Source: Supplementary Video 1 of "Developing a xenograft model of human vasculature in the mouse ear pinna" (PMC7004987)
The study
The authors culture pieces of human subcutaneous fat in Matrigel, implant them in the ear pinna of immunodeficient NSG mice, and image the grafts in living, anaesthetised mice by multiphoton microscopy. They use the model to study human red blood cells infected with the malaria parasite Plasmodium falciparum (strain ItG, selected for binding to ICAM-1).

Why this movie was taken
It is part of the intravital imaging of infected cells in the graft. Mice were given TNFα, AF647 anti-human CD31 antibody (to label human vessels) and unlabelled uninfected red cells, then a tail-vein injection of infected red cells (trophozoite stage) labelled with the dye CMTPX. Single panel; only red is evident in the two frames seen. Red is probably CMTPX, but the caption gives no colour key, and the source of the dimmer, diffuse red is not stated. 180 frames, about 1 s apart by the printed clock (0 to 2 min 53.6 s). Scale bar 20 µm.

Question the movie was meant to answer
How do labelled infected red cells behave in the vessels of the graft over time?

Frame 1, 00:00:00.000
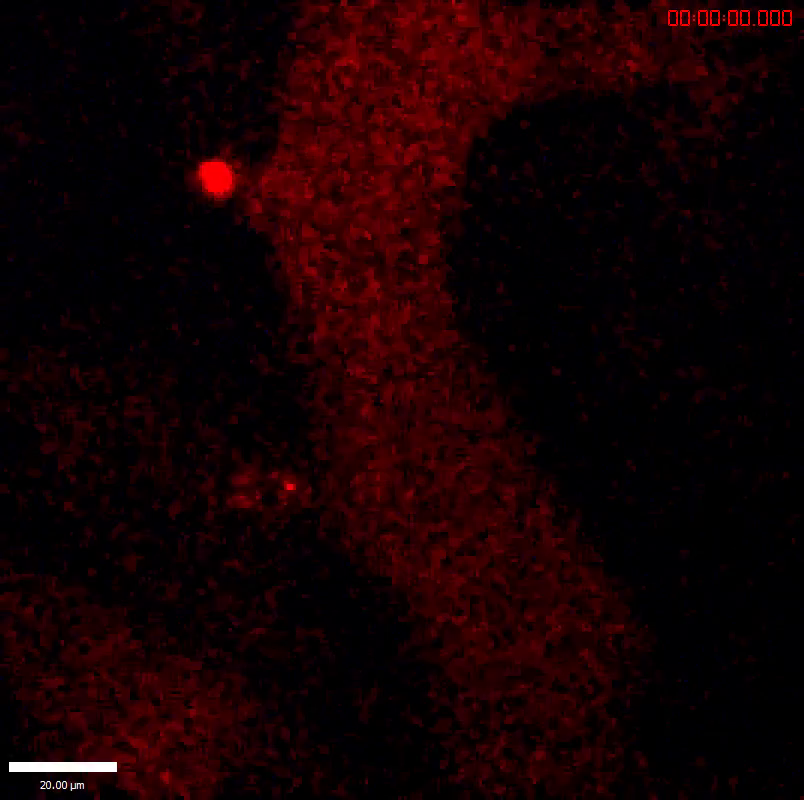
The system is a blood vessel in a graft of human fat living in a mouse ear, where human endothelium can carry flowing blood. In *P. falciparum* infection, trophozoites export the adhesin PfEMP1 to the red cell surface, and the infected cell can then bind endothelial receptors, resist flow and avoid clearance by the spleen. The ItG strain used here binds ICAM-1, which TNFα is known to raise on endothelium. The movie asks whether infected cells pass through, pause, roll or stay put.

At the start, a vessel about 30 µm wide, probably a venule, runs through the tissue and branches at one end. The faint signal filling its width suggests labelled lumen contents, though its source is unstated. No separate CD31 outline is visible, so this frame cannot show whether the vessel is human or mouse.

One intensely labelled body, about 6–7 µm across and so the size of a red cell, is probably a CMTPX-labelled infected cell. It sits just beside the main lumen, where a short, faint extension suggests the mouth of a side branch. It could be bound to endothelium, wedged in a narrow capillary or merely passing; a single frame cannot tell. Farther along the same side lie small, dimmer specks, possibly cell fragments or out-of-focus cells.

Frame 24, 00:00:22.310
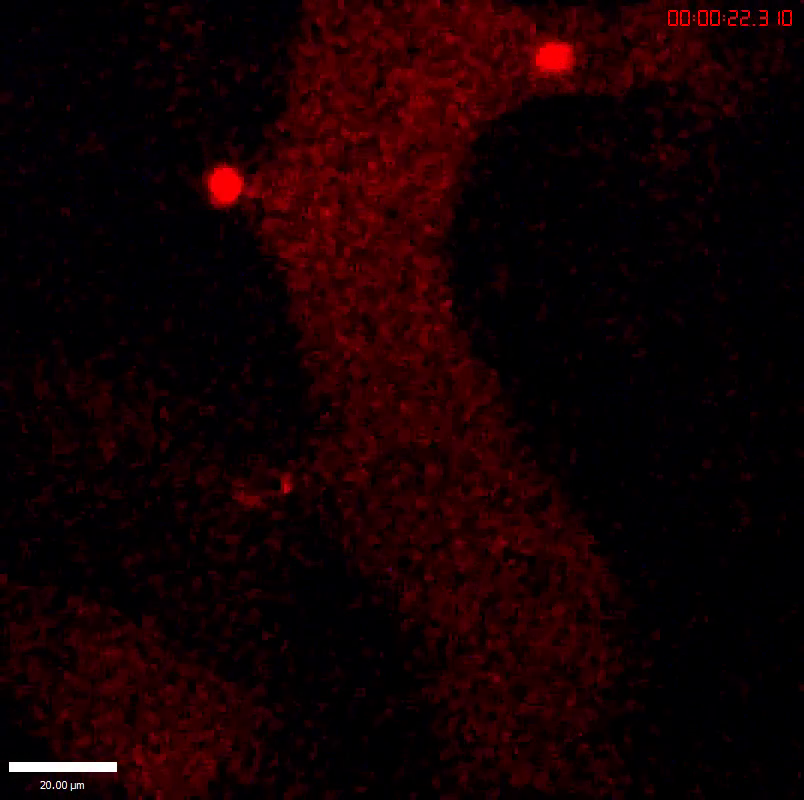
Two infected cells now show different behaviours: one stays held while another moves slowly along the vessel network. The first cell has remained at the mouth of the suspected side branch for 22 s, so it was not merely passing. It creeps only about 2 µm toward the main lumen, while the dim specks farther along barely shift, so tissue drift alone is an unlikely cause. A PfEMP1–ICAM-1 bond or a narrow capillary could hold it; these frames cannot separate the two.

A second cell of similar brightness and size appears in the larger branch at about 16.5 s and advances roughly 15 µm toward the junction by 22 s. It goes in fits: about 1.3 µm/s for four seconds, then nearly 8 µm in one second. Free flow in venules is typically far faster, so the cell is probably rolling on brief adhesive bonds, with the jump marking bonds that gave way; sluggish, uneven local flow is the alternative. Its direction fits a tributary draining into a venule, but one cell cannot establish that.

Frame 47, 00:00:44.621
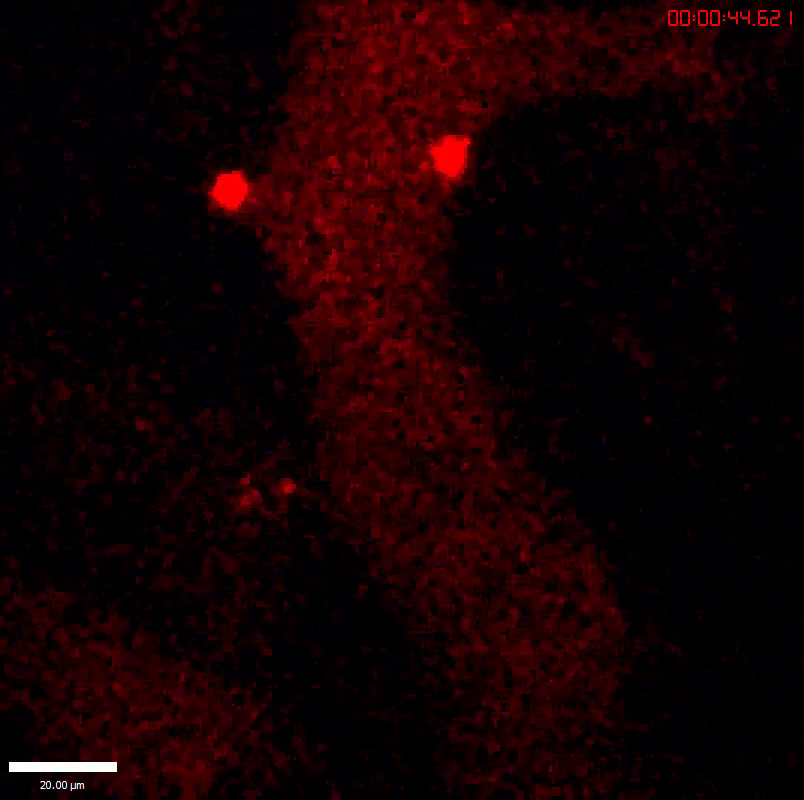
The moving infected cell goes from slow, jumpy travel to near arrest at the wall of the main vessel. It rounds the inner corner of the branch at about 3 µm/s on average, hugging the wall, but most of the distance comes in a few one-second jumps of up to 10 µm. It slows sharply after about 30 s, and from about 37 s it advances only about 1.5 µm, part of it a shift the first cell shares.

The lumen here is several cell widths across, so wedging cannot explain the stop. A stall in flow is also unlikely: at about 42 s another, elongated infected cell shows in the main vessel just upstream of the junction and is gone a second later, most simply because blood carried it off. Slow travel along the wall followed by braking therefore fits rolling on brief bonds that gives way to firmer adhesion. Flow-chamber reports disagree on whether ICAM-1 supports rolling or static binding, and in one study infected cells rolled only on CD36 (PMC7066226), so the motion does not identify the receptor. Low shear beside the corner may help. The cell's outline turns angular, perhaps from tethering or reorientation.

The first cell stays at its side-branch mouth, now held for 45 s.

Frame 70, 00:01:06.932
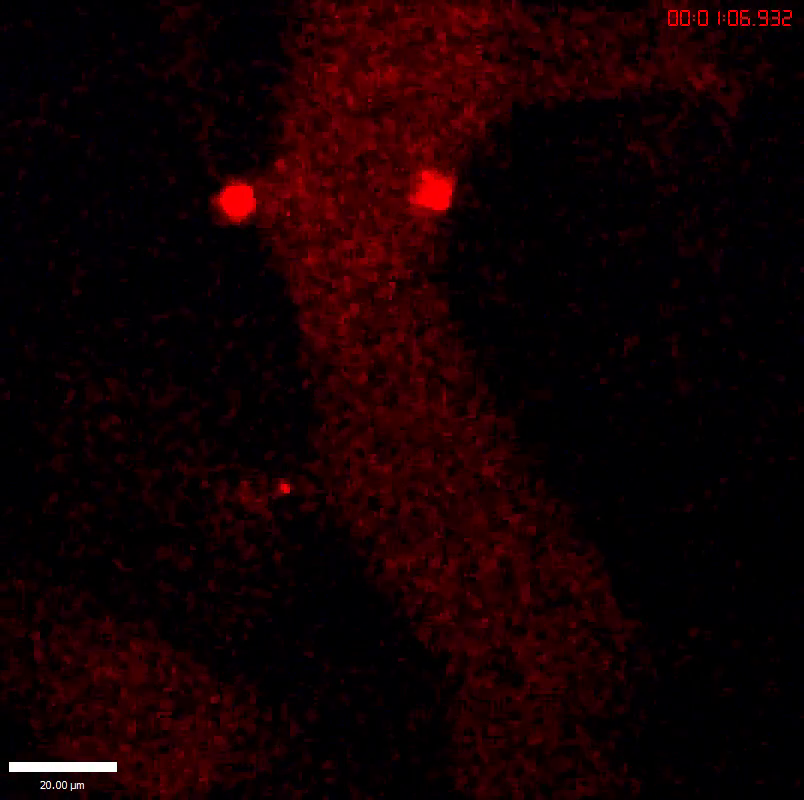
The second infected cell's arrest proves temporary: it creeps along the wall, then moves off faster, which fits adhesive bonds that break and re-form under flow. It travels about 7 µm in 22 s, slowly until about 59 s, then at roughly 0.5–0.8 µm/s. That is still well below its earlier 3 µm/s, and its outline keeps changing, perhaps as it turns or is pulled on its tethers. My earlier suggestion of firmer adhesion was therefore too strong.

At about 52 s, another cell-sized infected cell appears in the lumen a few cell widths from the second cell and is gone within a second. Probably it was carried through without binding, although it could have left the focal plane. The two cells share one stretch of vessel, so wall contact rather than stalled flow is the likelier brake on the second. At about 63 s a blurred infected cell also shows for one second in the neighbouring vessel, a first hint that blood moves there too.

The first cell stays at the side-branch mouth past 66 s, shifting about 2.5 µm while the remaining distant speck hardly moves. Slow creep on bonds, gradual squeezing through a narrow branch, or local tissue movement could all explain this.

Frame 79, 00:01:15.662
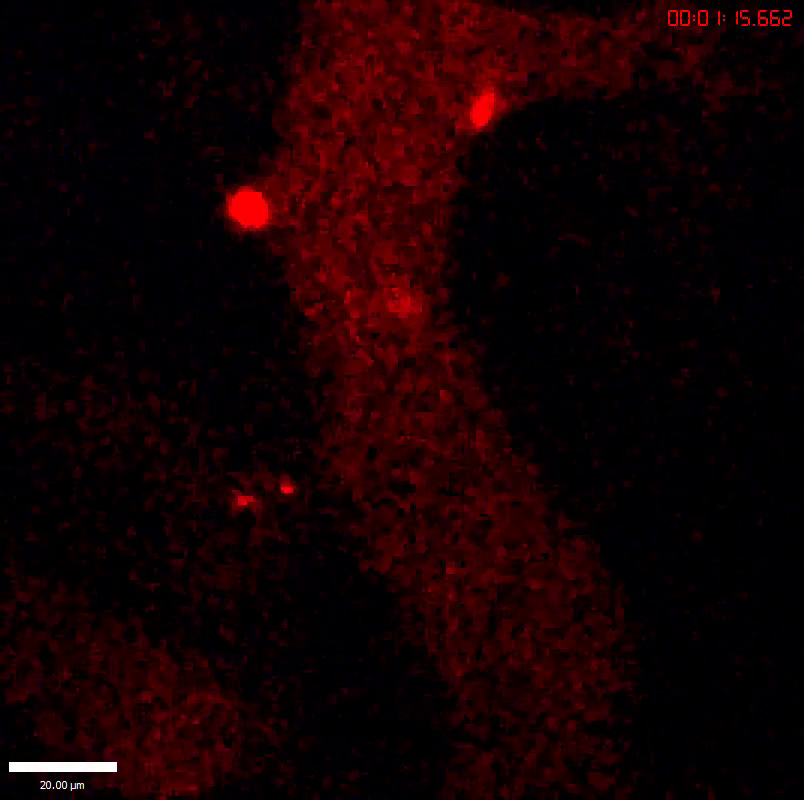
The second infected cell speeds up again but does not break free, advancing about 20 µm along the vessel in 8.7 s in uneven steps: up to roughly 4 µm/s, a near-pause around 72 s, then about 3 µm/s. This stop-and-go travel fits rolling on adhesive bonds that form and break under flow. The cell fades and shifts away from the visible side wall, so it is probably following the curved wall out of the focal plane; drifting into slow fluid near the wall is also possible.

More infected cells enter. One appears near the branch junction at about 68 s and is gone within 2 s, while another, elongated, lies at the inner corner by 75.7 s, where the second cell also passed. Flow division or local adhesiveness may bring cells there, and shear or a side-on view could explain its narrow shape.

The first cell moves about 2.4 µm toward the lumen while the persistent speck barely shifts, which favours slow creep or squeezing from the side branch over whole-field drift.

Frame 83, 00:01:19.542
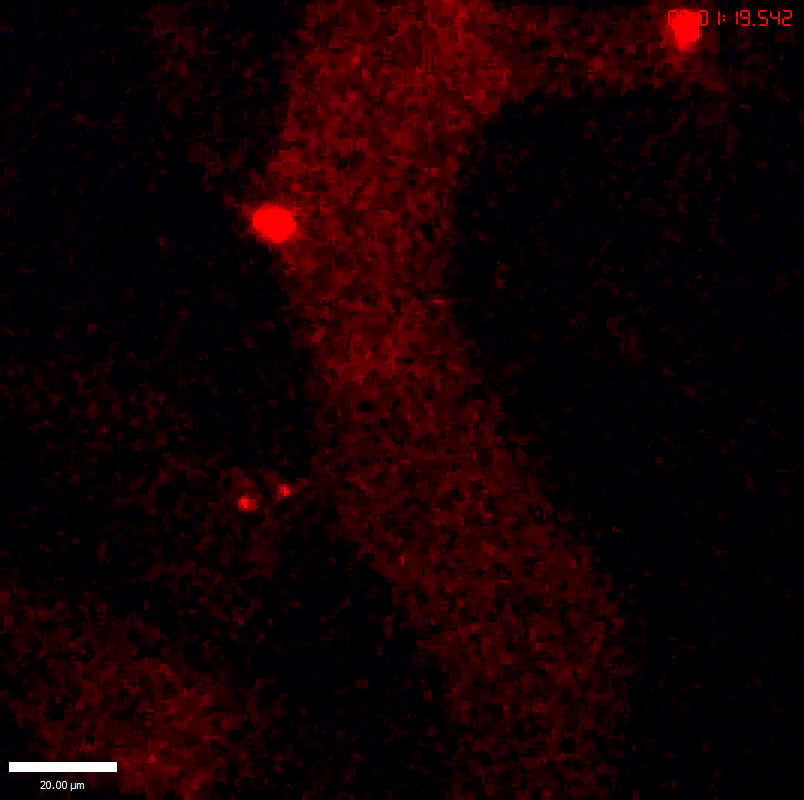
The first infected cell is leaving its 75 s hold and moving into the edge of the main lumen. It advances about 5 µm in 3.9 s, mostly in the first 2 s, then slows sharply and becomes wider along its direction of travel. The neighbouring specks barely shift, so the cell itself is moving. In the last second or so the side branch behind it, barely visible until now, begins to brighten, as if blood is entering a branch the cell had been plugging. Malaria-infected red cells are stiffer and may block capillaries (PMC3228770), so wedging, perhaps helped by adhesion, is now the likelier hold; shear from the main stream may help stretch the cell as it comes out.

The elongated cell at the inner corner is gone within 1 s, so it was probably passing rather than lodged there as my last note could imply. The second cell blurs into a faint patch that seems to drift slowly downstream, consistent with continued slow travel out of focus. Another infected cell now appears in the larger branch, on the route the second cell took; one frame cannot show whether it is bound.

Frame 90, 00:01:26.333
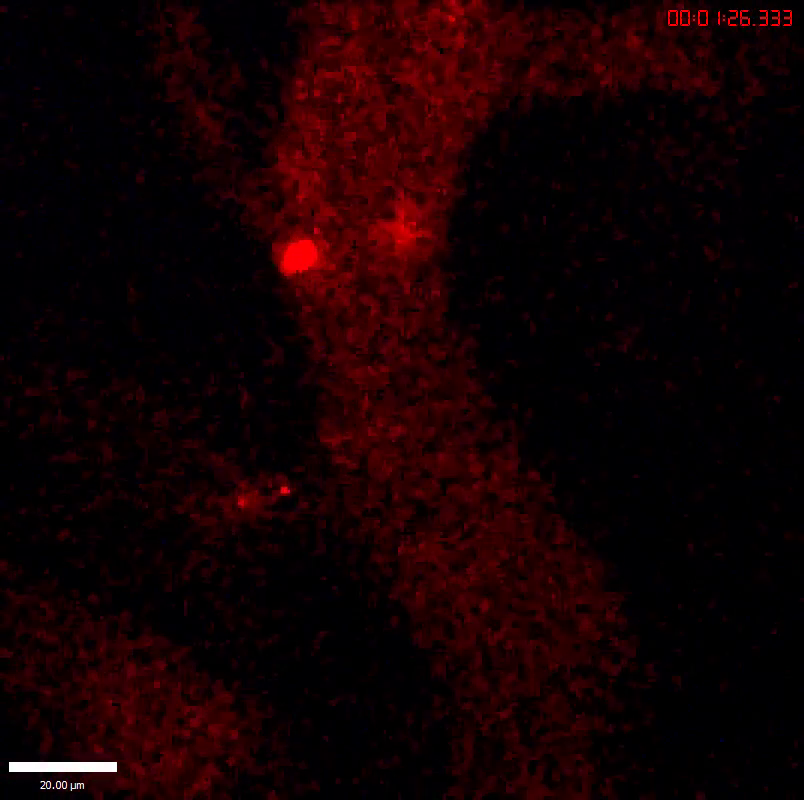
The first infected cell has unplugged its side branch: lumen signal along the branch behind it more than doubles between about 79 and 84 s, while the neighbouring vessel's does not change. Blood had probably been kept out, or the branch collapsed, while the cell sat in its mouth, so its 75 s hold was most likely a wedge, with or without adhesion; a change in the branch's width or depth is a weaker alternative. The branch drains into the main vessel, as a venule's tributary does.

The cell now travels slowly along the wall of the main vessel, where wedging no longer explains its pace. It moves about 8 µm downstream in 6.8 s, in uneven steps of roughly 0.4–1.7 µm/s, which fits rolling on bonds that break and re-form.

The newest cell crosses the larger branch much faster but also haltingly, with steps from about 3 to 19 µm/s, then slows to around 3–4 µm/s near the inner corner. By 86 s it has gone from there, and a blurred patch lies downstream in the main lumen. If this is the same cell, it covered about 30 µm in one second, probably after losing wall contact. The contrast with the first cell shows that flow continues and suggests that contact with the wall sets each cell's speed.

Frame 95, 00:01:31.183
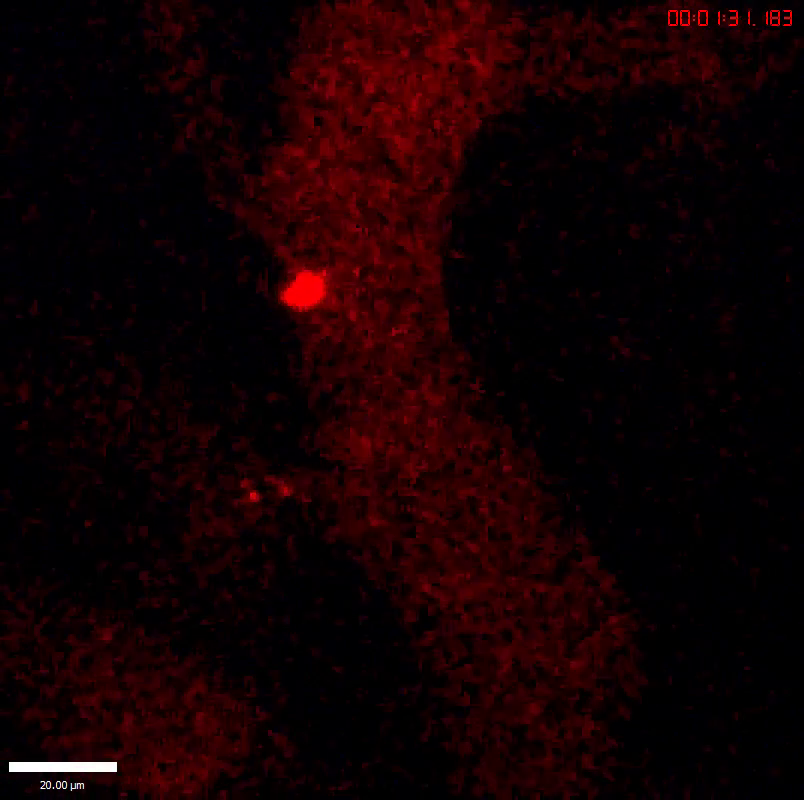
The first infected cell keeps rolling, or something close to it, along the side wall of the main vessel, still without either arresting or being swept away. It travels about 6 µm downstream in 4.9 s, at roughly 1.5–2 µm/s at first and then about 1 µm/s, while the specks beside the vessel stay put. Its outline changes between rounded and obliquely elongated, which could mean it is turning over as it moves; trophozoite-infected cells are stiffened and often flip along the wall in flow-chamber studies.

The blurred patch in the main lumen is gone within 1 s. A very faint brightening about 30 µm farther downstream may be the same cell; if so, it moves at about 30 µm/s, roughly twentyfold faster than the wall cell. Slower fluid near the wall alone would probably not produce so large a gap in a vessel this narrow, so adhesive drag remains the better explanation, though the receptor is unknown.

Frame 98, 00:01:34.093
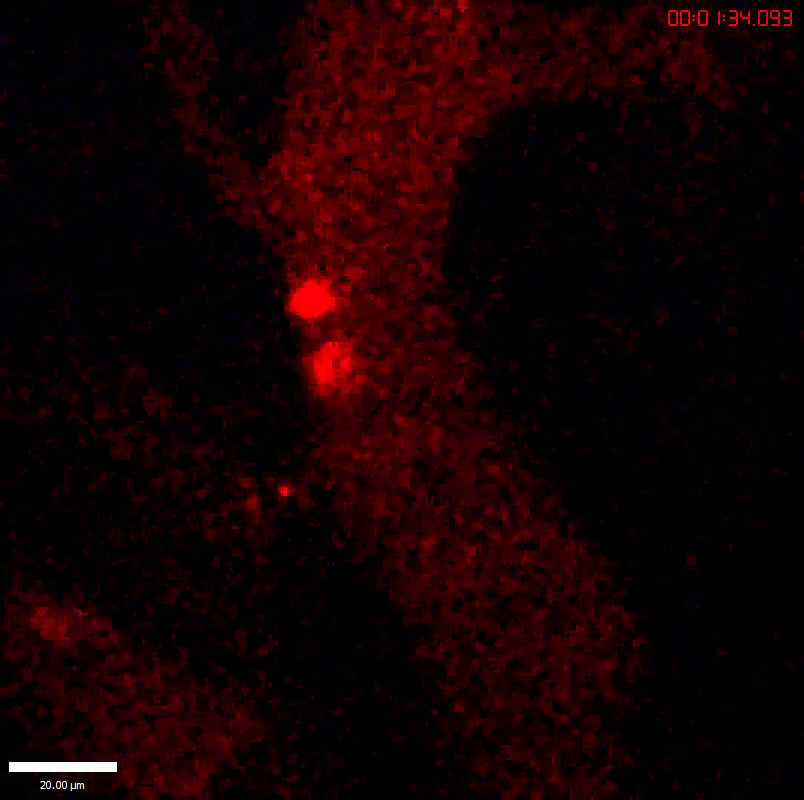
The first infected cell nearly stalls on the main vessel wall, then creeps on, as expected if a few adhesive bonds hold it against flow until they give way. It moves only about 2 µm in 2.9 s, with most of its downstream progress in the last second, while the neighbouring specks stay put. Its outline broadens across the vessel and then rounds up again, which fits slow turning or pulling on tethers, although its orientation is not resolved.

Another, dimmer infected cell appears within the final second, about 12 µm downstream along the same wall. It was not visible upstream just before, so it either swept past the first cell quickly or came in from another depth. Its blurred, elongated look suggests motion or defocus. One frame cannot show whether it is binding; if it slows here, this wall would look adhesive or sheltered from flow.

A faint patch in the neighbouring vessel may be a further, out-of-focus cell.

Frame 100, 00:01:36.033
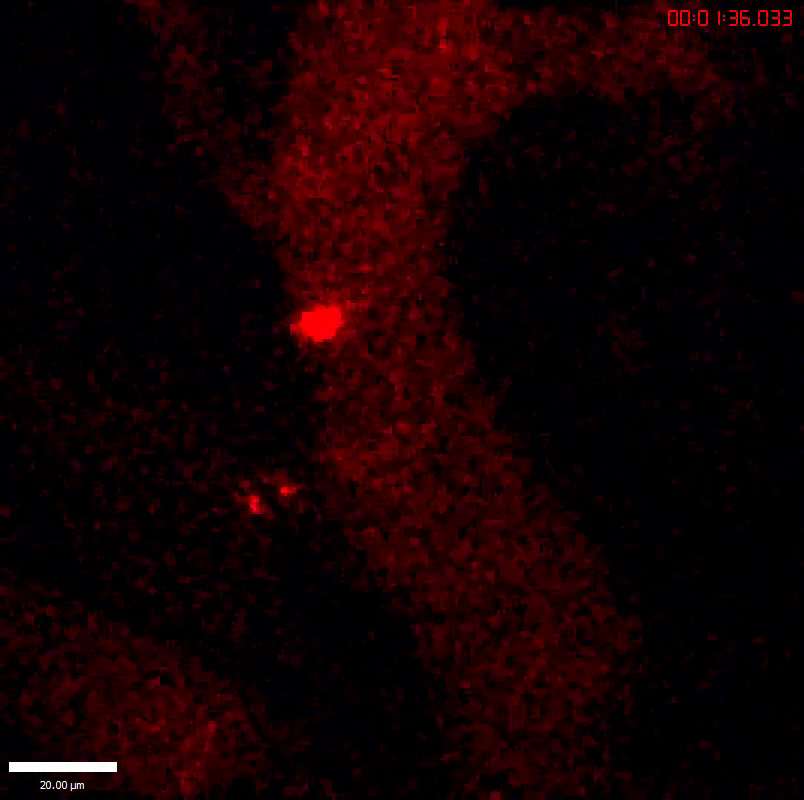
The dimmer infected cell does not bind at this stretch of wall: it is gone from its position within 1 s, while the first infected cell keeps its slow, stop-and-go travel. A faint patch about 17 µm farther downstream at 95 s may be the dimmer cell moving out of focus. If so, it was going at roughly 17 µm/s, several times faster than its neighbour. The wall here therefore does not slow every infected cell that passes near it; the dimmer cell may have run at another depth without touching the endothelium, or carried too little active adhesin to catch.

The first cell, after its near-stall, advances about 3 µm in the first second and then about 1.5 µm in the next, as the stationary specks beside the vessel hold their place. That release and braking again fits rolling on short-lived bonds. Its outline goes from compact to wider across the vessel, perhaps as it turns.

The faint patch in the neighbouring vessel has also gone, consistent with a cell in transit.

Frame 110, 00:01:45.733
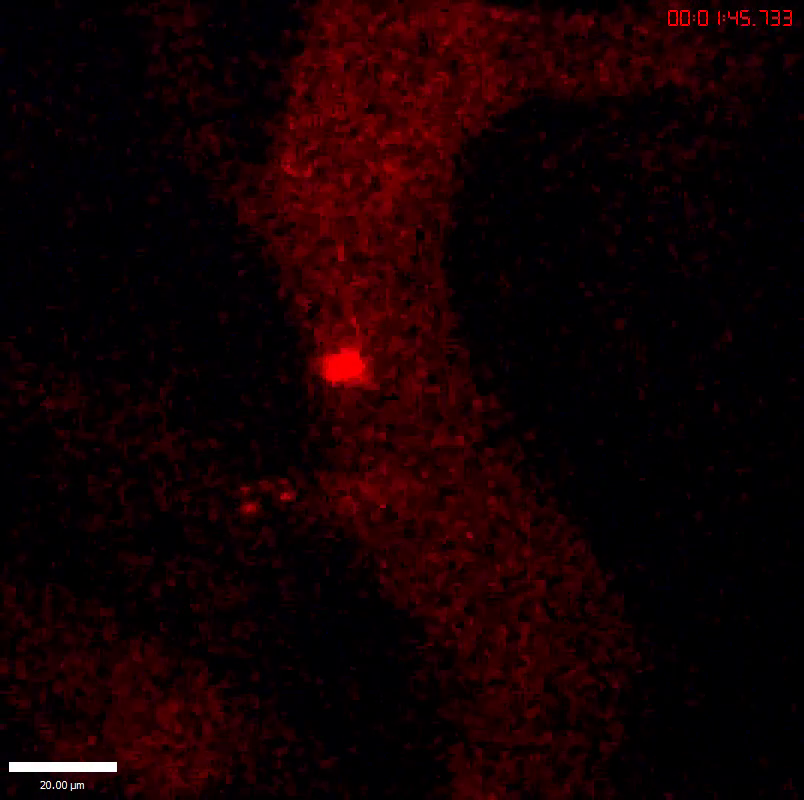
The first infected cell continues what looks like rolling along the main vessel wall, now more steadily, with no near-stall like the one around 93 s and no escape into the stream. It moves about 9 µm downstream in 9.7 s, starting near 0.6 µm/s, rising to about 1.5 µm/s around 40 s past the minute, then settling near 1 µm/s. Its path bends with the wall while the specks beside the vessel shift less than 1 µm, so it is moving along the endothelium rather than with the tissue.

Since leaving the side branch it has covered about 30 µm in 26 s. Sustained slow travel suggests that bonds keep forming ahead as others break behind, without maturing into firm arrest. The cell briefly widens across the vessel, turns angular and rounds up again, which could be flipping or pulling on tethers.

No other infected cell is evident in the main lumen, so nothing gauges the flow now; slower blood could also contribute.

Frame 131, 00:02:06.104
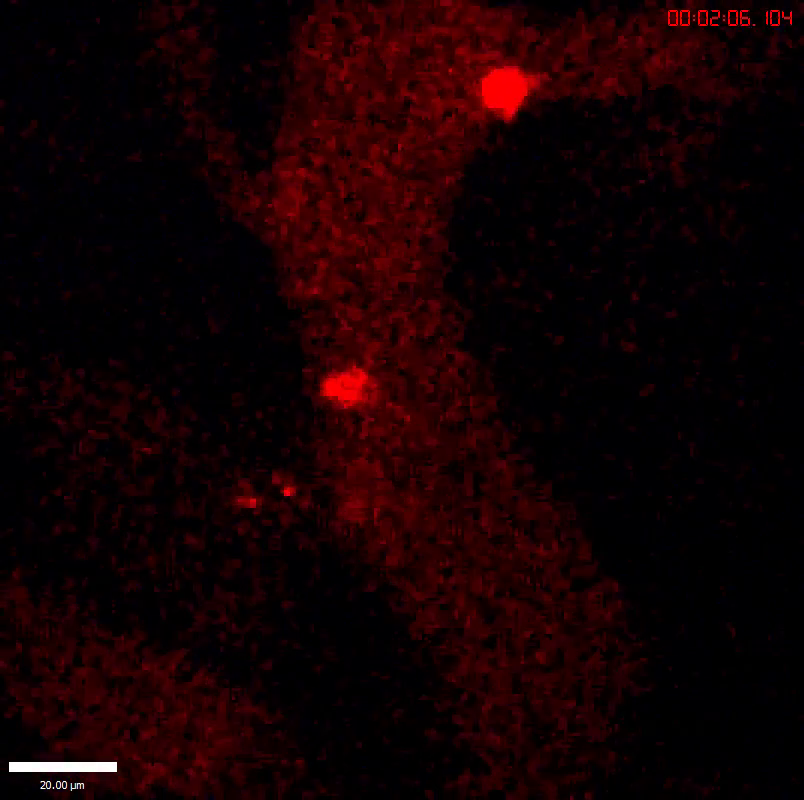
The first infected cell goes from rolling to near arrest on the main vessel wall, so my last remark that its bonds were not maturing into firm arrest now needs softening. It slows from about 0.7 to 0.3 µm/s and, after about 112 s, moves only about 1 µm in nearly 14 s. The lumen here is several cell widths across, so wedging is unlikely; more or longer-lived bonds, or a stickier patch of endothelium, would explain the stop. Its outline becomes uneven and lobed, perhaps because it is tethered or turning.

Two infected cells then arrive by the larger branch. One enters at about 121 s at 9–13 µm/s; at 123 s a second lies just ahead of it, about 9 µm away, and a second later only one bright body is seen. The leading cell was probably swept on, but the remaining body looks somewhat larger than before, so the two may have come together or overlapped in view. It brakes to under 1 µm/s at the same inner corner used before, with a pointed edge facing the wall that could be a tether or drag. This traffic argues against a general halt in flow, although local flow beside the first cell remains unmeasured.

